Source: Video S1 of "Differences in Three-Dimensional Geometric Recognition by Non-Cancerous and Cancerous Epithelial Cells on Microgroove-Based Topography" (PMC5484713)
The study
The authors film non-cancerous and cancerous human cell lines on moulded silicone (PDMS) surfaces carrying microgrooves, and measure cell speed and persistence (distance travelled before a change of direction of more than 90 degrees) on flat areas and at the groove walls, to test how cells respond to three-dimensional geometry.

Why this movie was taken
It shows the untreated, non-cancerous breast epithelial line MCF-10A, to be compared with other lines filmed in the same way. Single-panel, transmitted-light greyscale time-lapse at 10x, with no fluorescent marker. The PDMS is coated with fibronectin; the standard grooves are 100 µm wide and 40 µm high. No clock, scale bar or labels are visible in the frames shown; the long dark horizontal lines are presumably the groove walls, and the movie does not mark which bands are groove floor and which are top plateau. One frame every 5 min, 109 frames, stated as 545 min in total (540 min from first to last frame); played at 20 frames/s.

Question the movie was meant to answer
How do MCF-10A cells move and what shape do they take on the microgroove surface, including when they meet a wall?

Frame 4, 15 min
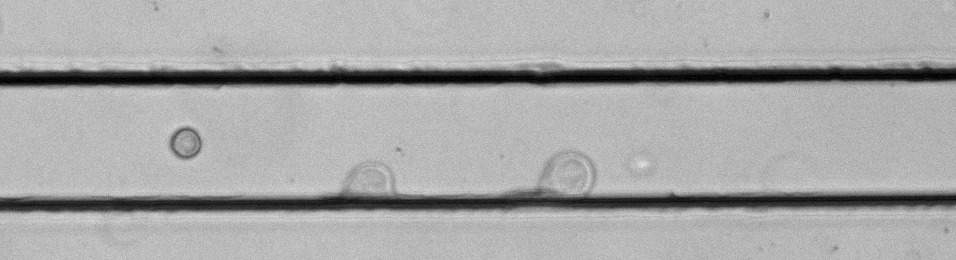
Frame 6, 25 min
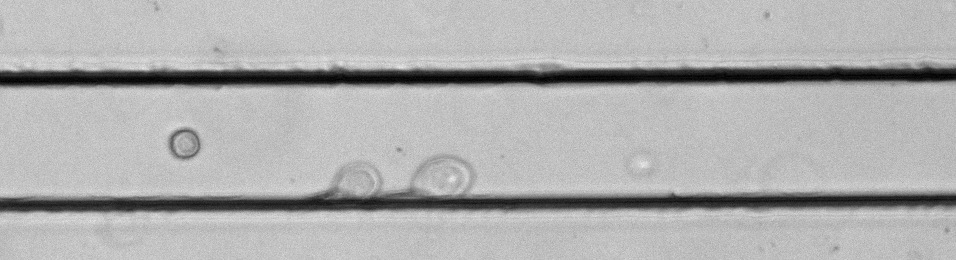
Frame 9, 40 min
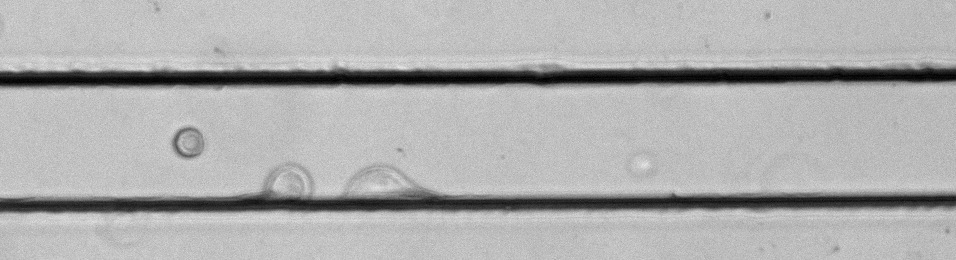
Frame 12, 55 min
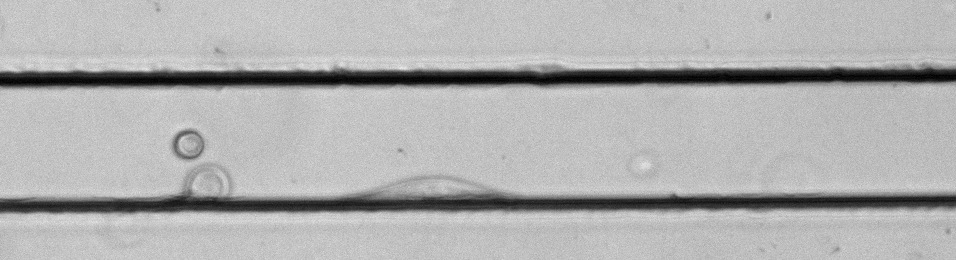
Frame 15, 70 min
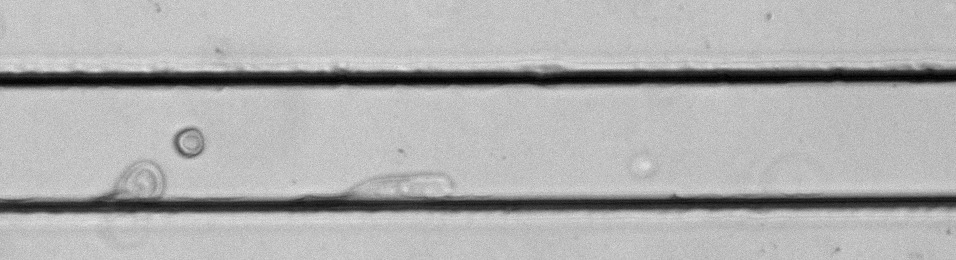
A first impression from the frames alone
A non-cancerous epithelial line glides fast and persistently as a compact dome behind one short wall-bound front. Frames: the body stays rounded and of nearly constant shape while a thin dark process leads along the wall, and runs cover hundreds of micrometres without a turn. Several cells do this at different times. Established: spread epithelial cells on flat substrates usually move slowly with a broad lamella and turn often. Inference: the wall may switch the cell to a state in which adhesion is confined to the front and the body is carried with little drag. Speeds of about 4-10 µm/min assume 100 µm between walls; that scale is probably too large, but even half these values would exceed the averages cited in the notes.

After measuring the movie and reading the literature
Breast cells glide fast along groove walls
In this one movie, normal breast cells at a groove wall often travel far as rounded domes behind one thin leading foot, which the paper itself already measured and pictured.

What cannot be tested comes first: this transmitted-light movie has no marker and no scale, so it says nothing about adhesion, actin or drag, and it has too few floor cells for a flat control.

What is seen is clear. In 6 of 6 measured runs, chosen because they looked like domes and made by about four individuals, a compact breast epithelial cell travelled along the wall with its thin process in front and never stepped back, at 23-54 pixels per five-minute frame (kymograph). The process led in both directions, so it is a front and not a tail. Drift is a few pixels and a loosely attached round cell stays put.

Several measurements narrow the claim. A train of flattened, touching cells also went about 30 pixels per frame, so fast travel does not need the dome. Runs end in reversals near the same two places, several with contact. Two floor cells after an apparent division moved 28-33 and 10-45 pixels per frame, overlapping the wall runs. The first reader's scale is too large; from cell size I infer a mean of 170-240 µm/h, 1.4-2 times the published average, probably because clear runs were selected.

Among five other movies, RWPE1 clearly repeats the behaviour and RWPE2 partly does. In the APC-deficient, RAS and MDA-MB-231 movies I saw no long dome runs in sampled frames, but did not track cells, and the fast tail of the rough speed measure in MDA-MB-231 overlaps this movie.

The source paper already reports the finding: 2.5-fold speed and 6.2-fold persistence for MCF-10A at the groove, the same dome with one thin process, and wall-aligned actin and leading-edge vinculin with smaller adhesions in RWPE1. Latrunculin stops MCF-10A while the compact shape stays. Figs 2, 5, S1 and S2 were read only by caption.

The interpretation is partly supported. The authors' 2020 paper shows leading-edge adhesions in MCF10A at 90° walls, but also on flat ground, so the wall does not newly confine adhesion to the front. That paper also has MDA-MB-231 at 90° walls as fast as MCF10A (118 versus 95 µm/h), unlike the source paper, so I make no claim that fast wall travel belongs to non-cancerous cells. That the body is carried with little drag is untested.

The finding is real and ordinary in this context: it is the paper's main result, followed up in print. Only traction and adhesion turnover under a moving dome would add something.

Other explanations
1. One-dimensional confinement alone gives fast persistent runs in many cell types. For: 1D lanes are an established field (abstracts only); the 2020 paper has invasive MDA-MB-231 at 90° walls at 118 µm/h, not slower than MCF10A at 95 µm/h. Against: the source paper plots only small gains for MDA-MB-231 and RAS cells. The two papers disagree for MDA-MB-231. About 35%; it overlaps with the leading account.
2. The process is a towed tail. Against: it leads in 6 of 6 runs, both directions. Under 3%.
3. Flow, drift or rolling. Against: the loosely attached round cell stays in place, drift is a few px, two cells move opposite ways at frames 9-11. Under 2%.
4. Wrong scale inflates speed. Partly true for the 100 µm assumption; at the inferred scale the mean is 1.4-2 times the paper's 119 µm/h. The paper tracked the lamellipodial edge and averaged many cells; selection of fast runs is likely.
5. These cells are fast anywhere, for example after division. For: 2 of 2 tracked floor cells overlap the slower wall runs. Against: the paper's larger flat sample, about 48 versus 119 µm/h. About 10%.

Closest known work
Nearest: PMC5484713 (opened, source): same cells, same movie, same speed, persistence and shape claim, with front-adhesion evidence in RWPE1.
Next: PMC7145876 (passages opened, same topic, 2020): MCF10A flat 36 µm/h and 18 µm versus 95 µm/h and 419 µm at 90° walls; leading-edge vinculin at walls and on flat; myosin IIA along the wall; blebbistatin and calyculin tests. Differs in acute walls and in fast MDA-MB-231.
PMC3176770, PMC11062138, PMC6481732: abstracts only, guidance by grooves or lines in other settings. Kushiro 2015 Langmuir: cited as the origin, not opened.
Left as new: nothing in the main claim; only the untested low-drag idea.

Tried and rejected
Tail rather than front (rejected). Drift, flow, repeated frames (rejected). 100 µm between walls (rejected on cell size, inferred). Raw speed comparison across movies: rough ranking only, with the S8 tail overlapping S1. Floor cells as a flat control: too few (two, apparently new daughters), but they count against a sharp wall-floor difference here. Could not be run: calibrated flat-versus-wall tracking in this movie, adhesion and traction imaging, per-cell tracking in S6-S8.

